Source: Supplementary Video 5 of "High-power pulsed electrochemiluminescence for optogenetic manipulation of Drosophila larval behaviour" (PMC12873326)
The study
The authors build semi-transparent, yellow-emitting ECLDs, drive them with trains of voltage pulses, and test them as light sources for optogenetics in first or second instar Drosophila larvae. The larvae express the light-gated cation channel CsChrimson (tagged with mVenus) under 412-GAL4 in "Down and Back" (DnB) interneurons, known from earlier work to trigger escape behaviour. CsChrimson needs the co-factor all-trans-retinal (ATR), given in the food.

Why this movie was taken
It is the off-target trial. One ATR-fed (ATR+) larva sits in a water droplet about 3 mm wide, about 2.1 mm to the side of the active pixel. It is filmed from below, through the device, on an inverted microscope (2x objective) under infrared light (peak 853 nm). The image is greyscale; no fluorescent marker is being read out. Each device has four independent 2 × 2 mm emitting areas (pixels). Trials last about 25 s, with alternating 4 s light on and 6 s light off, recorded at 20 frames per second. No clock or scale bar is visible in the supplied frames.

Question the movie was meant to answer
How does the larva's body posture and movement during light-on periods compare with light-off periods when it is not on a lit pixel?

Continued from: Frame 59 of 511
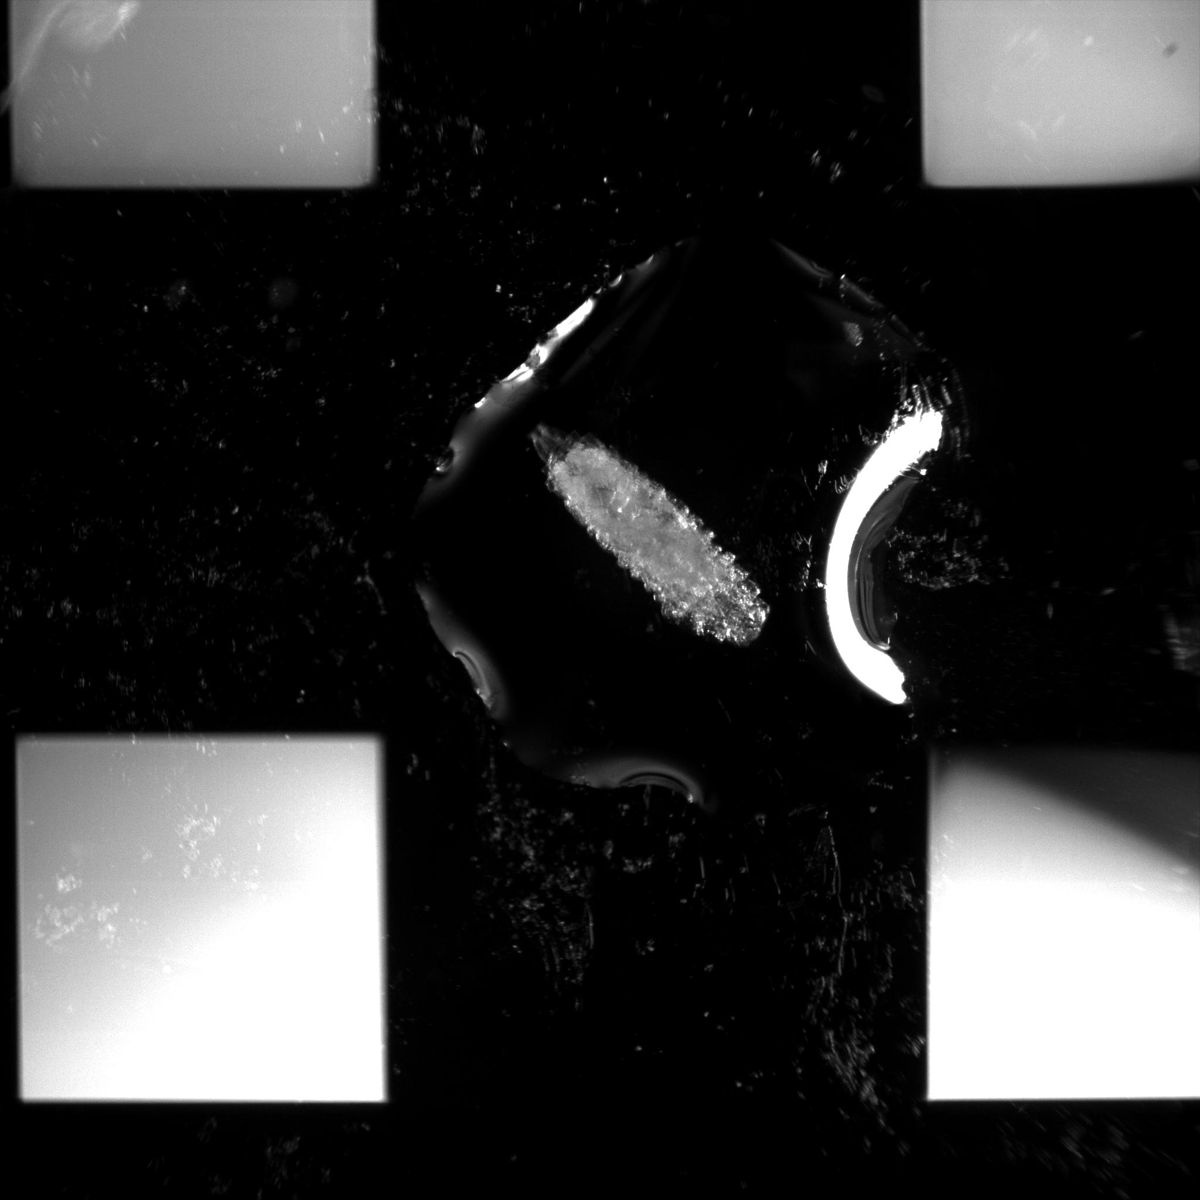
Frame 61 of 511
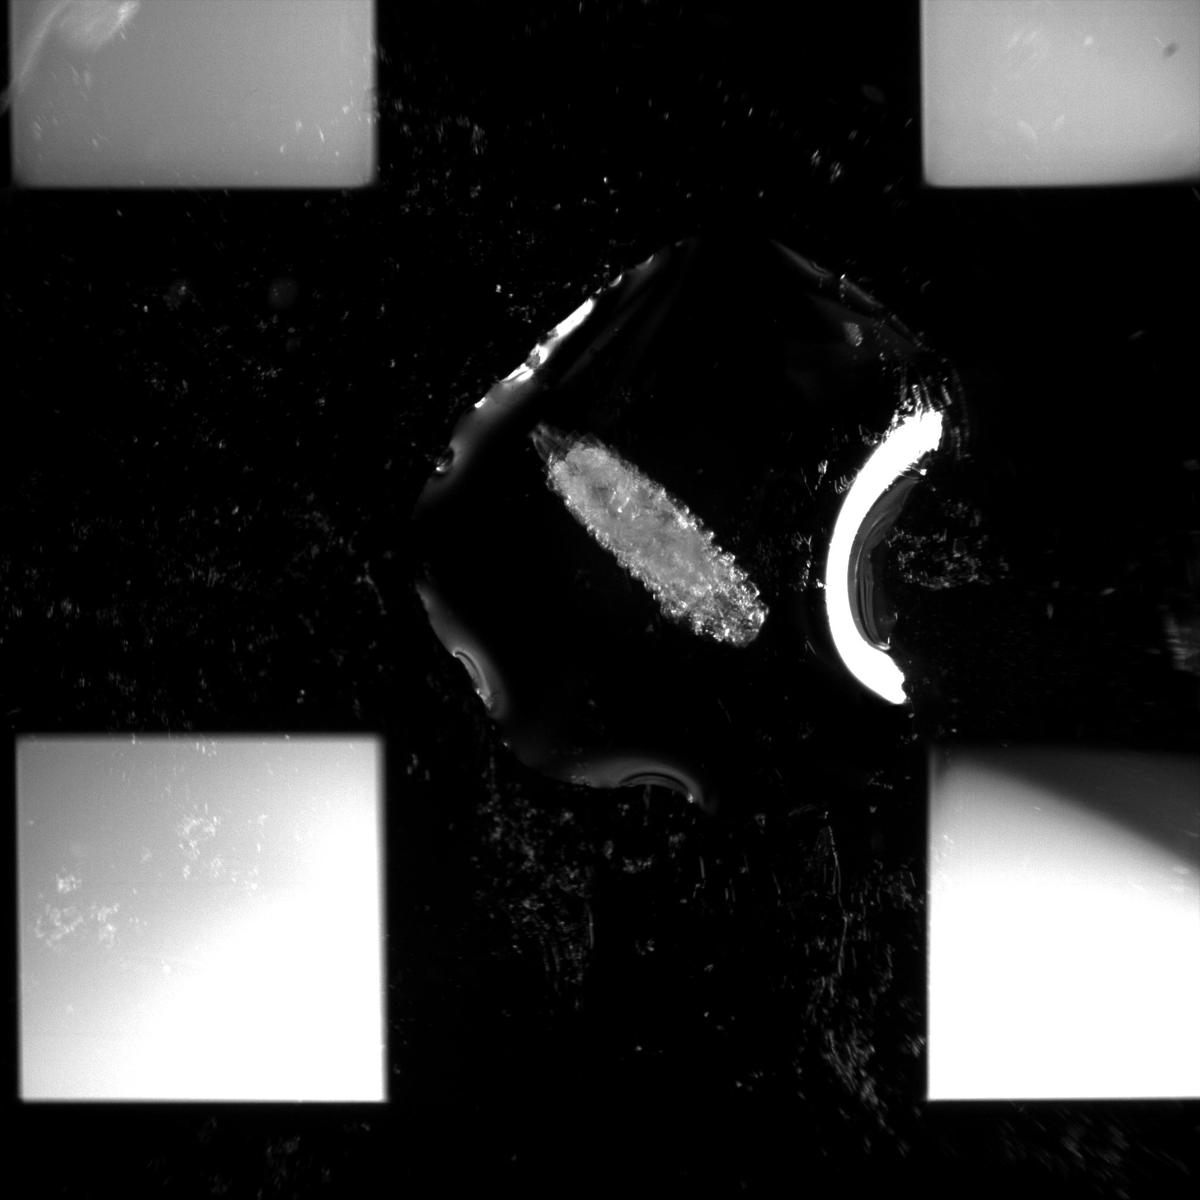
The larva does not visibly change over this 0.1 s, about 0.85 s into the light. Its trunk stays straight, the narrow tip stays put, and any shift at the blunt end is too small to count as a movement. Its body-wall muscles are thus still holding posture, with no one-sided shortening to suggest DnB-driven bending. This interval is too brief to add much to the case against off-target recruitment.

The pixels again brighten for one frame and then fall back. In other work, Chrimson closes with a time constant of about 25 ms [PMC5931537], so the channel and the neuron's membrane would partly smooth such pulses. If any stray light is reaching the DnB neurons, its average over many pulses probably matters more than any single frame's brightness.

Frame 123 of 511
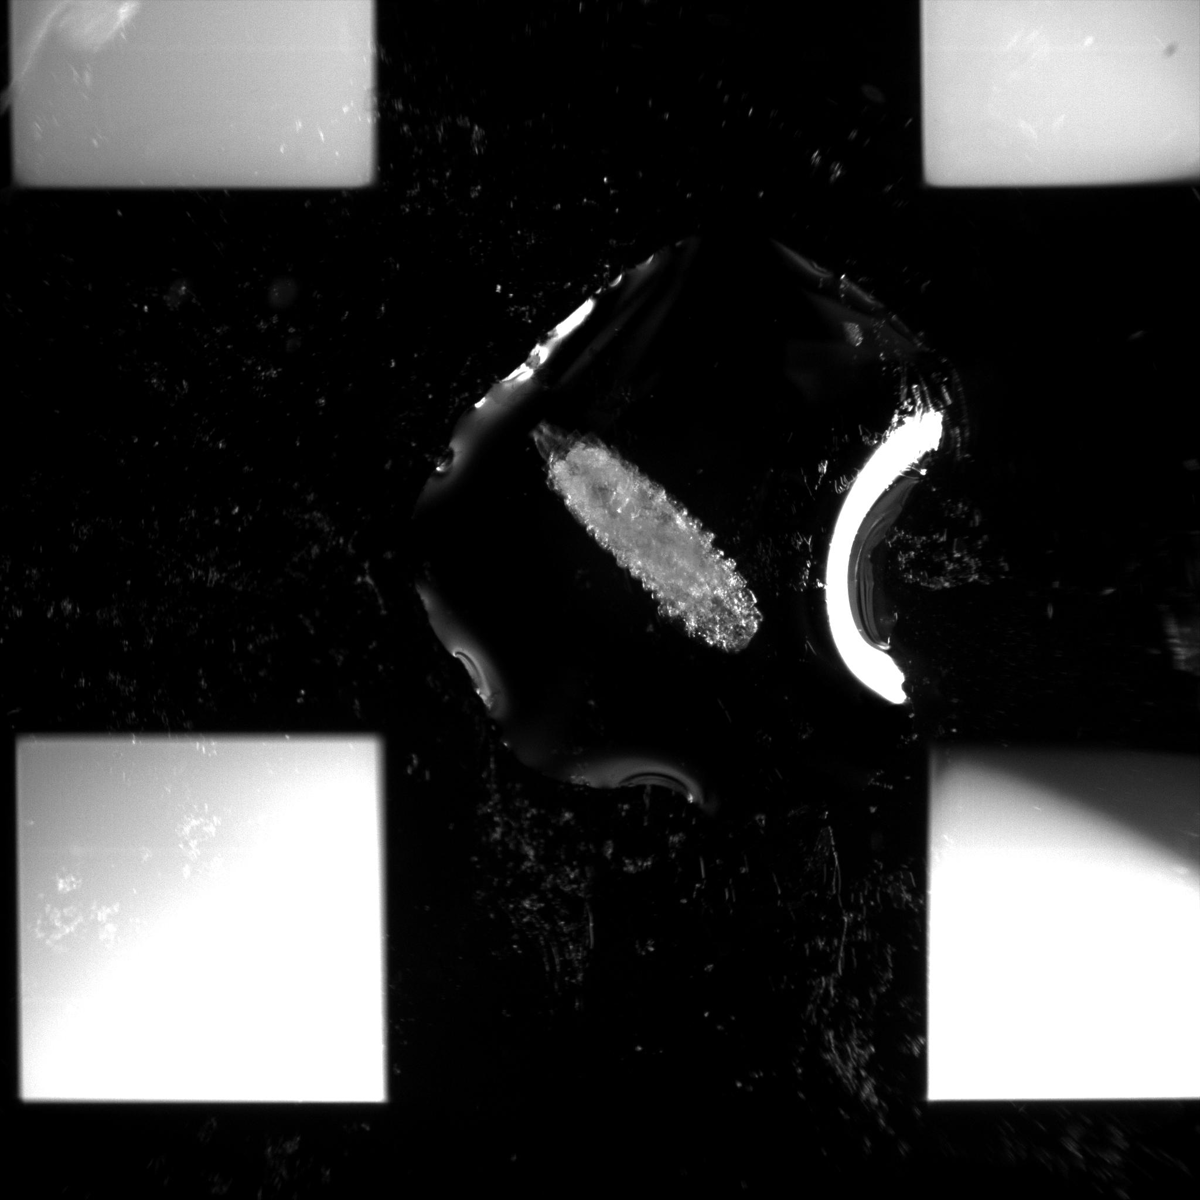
The larva comes to the end of its first 4 s light period, about 3.9 s after onset, without an escape posture at any time since the last note. Its tail and rear trunk stay fixed, and only the blunt end moves. It reaches about 15 µm further out for a while, roughly 1.5 s into the light, then draws back to a little short of where it was, and swings about 35 µm sideways with small wobbles on the way. Longitudinal muscles on the two sides of the front segments have probably traded tension, much as in the dark, although a slight roll of that end could add to the effect.

A weak drive has now had seconds to build up through the DnB circuit, and no brief C-bend came and went, so this strengthens the case that stray light is below the threshold for escape. The swing back to the other side is similar in size to the one made in the dark, so it needs no light effect. The larva's small range of movement still leaves low responsiveness possible, because nothing here shows that it would bend on a lit pixel.

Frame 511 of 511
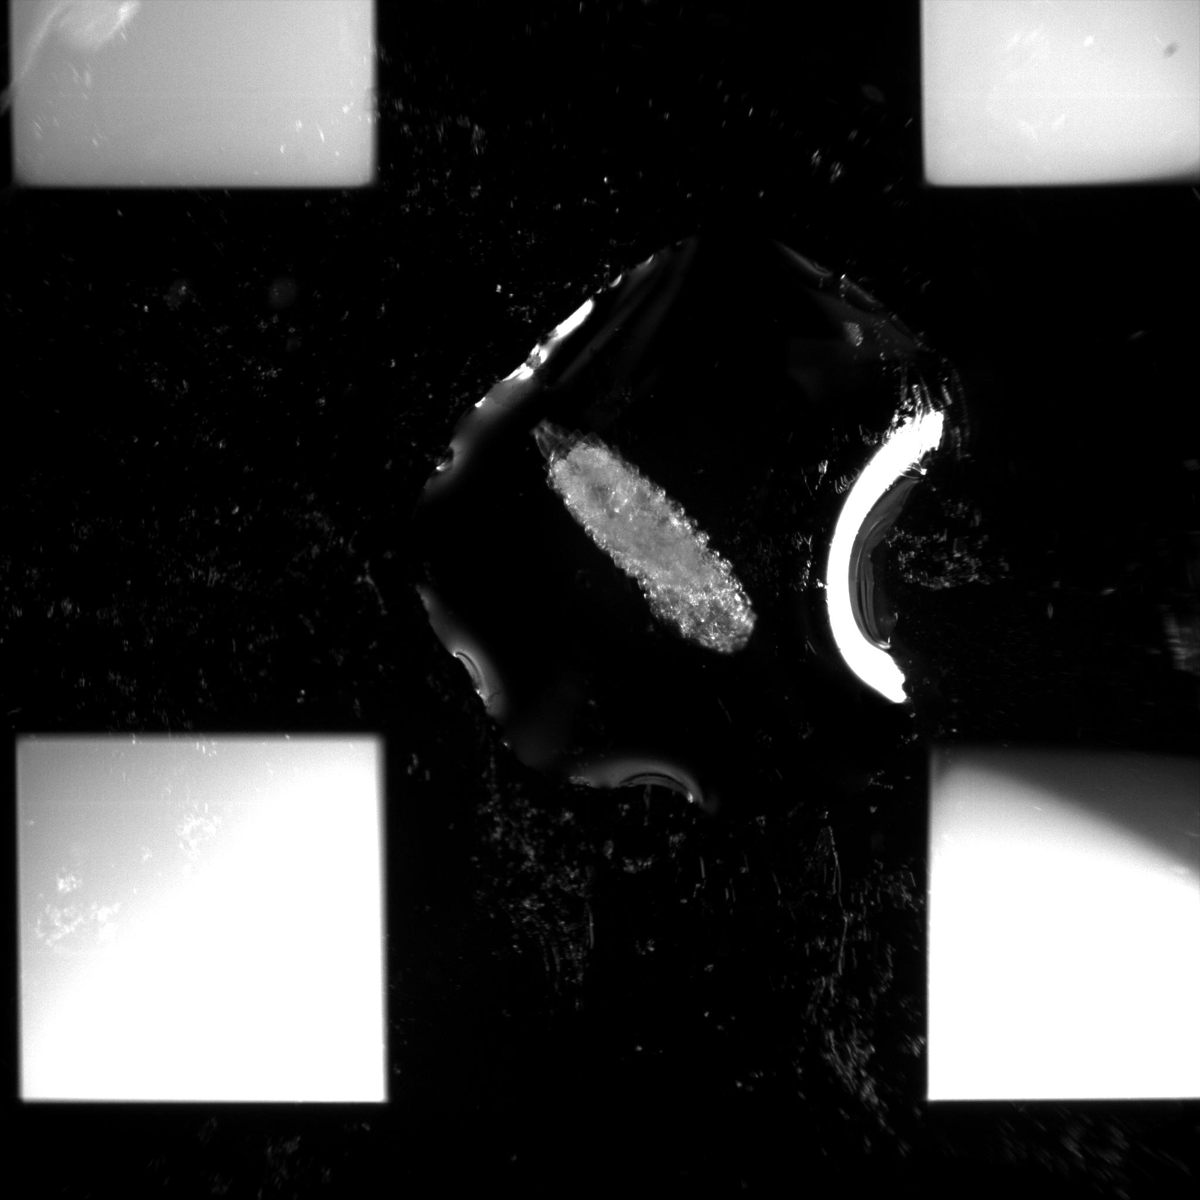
The larva ends the trial nearly straight and in the same place, about 3.4 s into the third light period, but its blunt end has kept swinging during the roughly 19 s since the last note. The tail never leaves its place and no contraction wave passes along the trunk, so this is local bending of the front segments, probably head probing about an anchored rear.

In the following dark period the swings stay small, about 40 µm. During the second light period the blunt end swings about 50 µm to one side and then roughly 85 µm back. The quickest swing, about 50 µm in 0.4 s, comes just after that light goes off. Another of about 50 µm follows the third onset and is largely undone within a second. Against the last note, the end finishes only about 30 µm sideways and slightly drawn in.

No C-bend or roll occurs in any of these frames, and the body axis never bows by more than about 5% of its length. Repeated pulses have therefore not recruited visible DnB escape, which supports stray light being too weak. The larger swings near the later pulses could hint at a slight arousal, but the fastest came in darkness, and three pulses in one larva cannot separate a weak light effect from spontaneous probing.

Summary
In this larva, DnB interneurons carry CsChrimson with its retinal co-factor, so enough yellow light should depolarise them. Through downstream motor circuits, one-sided contraction of body-wall muscle would then bend the animal. It lies between four pixels that light together, at about 2.15–6.15 s, 12.15–16.15 s and from 22.15 s to the end at 25.5 s.

The larva stays nearly straight throughout. Its narrow, forked tip, probably the tail with its paired posterior spiracles, never moves measurably. Only the blunt end, probably the head, sways. It already swings about 30 µm in the opening dark period. It swings back roughly 40 µm in the first half second of light, stalls, and returns by the end of that pulse. The second light period holds a larger sway, about 50 µm one way and 85 µm back, and the fastest swing of the trial comes just after that light goes off. Another swing of about 50 µm follows the third onset and is largely reversed. No frame shows a C-bend, a roll, a crawling wave or net travel.

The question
Posture is essentially the same with the light on and off: a nearly straight body anchored at the tail, with the axis never bowing by more than about 5% of its length. Movement differs at most slightly. The head-end swings are larger in the second and third light periods than in the long dark period between the first two pulses, but a large swing also falls just after light-off. Sliding the light schedule along the movement record gives an on–off difference in swing speed this large about one time in six, so it is no evidence of a response.

The movie answers this for one larva, as I saw it: stray light did not recruit visible escape. In the companion on-pixel trial, an ATR-fed larva folded into a C within about a second of its first pulse, then straightened after the light ended. That larva was already curved in the dark, however, and a larva filmed with no light also curled into a C at times, so a single bend is not proof of activation. The present larva was not seen on a lit pixel, so poor responsiveness remains possible.

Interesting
First, the head end moves while the tail stays fixed. The larva may be snorkelling, holding its posterior spiracles to air at the droplet edge, as larvae do in wet food [PMC5584988]. I am confident of the movement, fairly confident of the polarity, and less sure that the tail touches air. A side view of the droplet would settle it.

Second, the larva makes no net progress even before the light. A need to keep the tail at the air surface, poor traction in water, handling stress or low arousal could each hold it in place, and some of these would make a missing response less informative. The lack of travel is clear; its cause is a guess. Giving the same larva touch and then on-pixel light would test its responsiveness.

Third, a weak subthreshold drive might enlarge head swings without a C-bend. The driver 412-GAL4 also labels brain neurons and a few other nerve-cord cells [PMC5869015], so such an effect need not come from DnB neurons. I have low confidence that it exists. Tracking the head end across many ATR-fed and ATR-free larvae, with graded light doses, would decide.

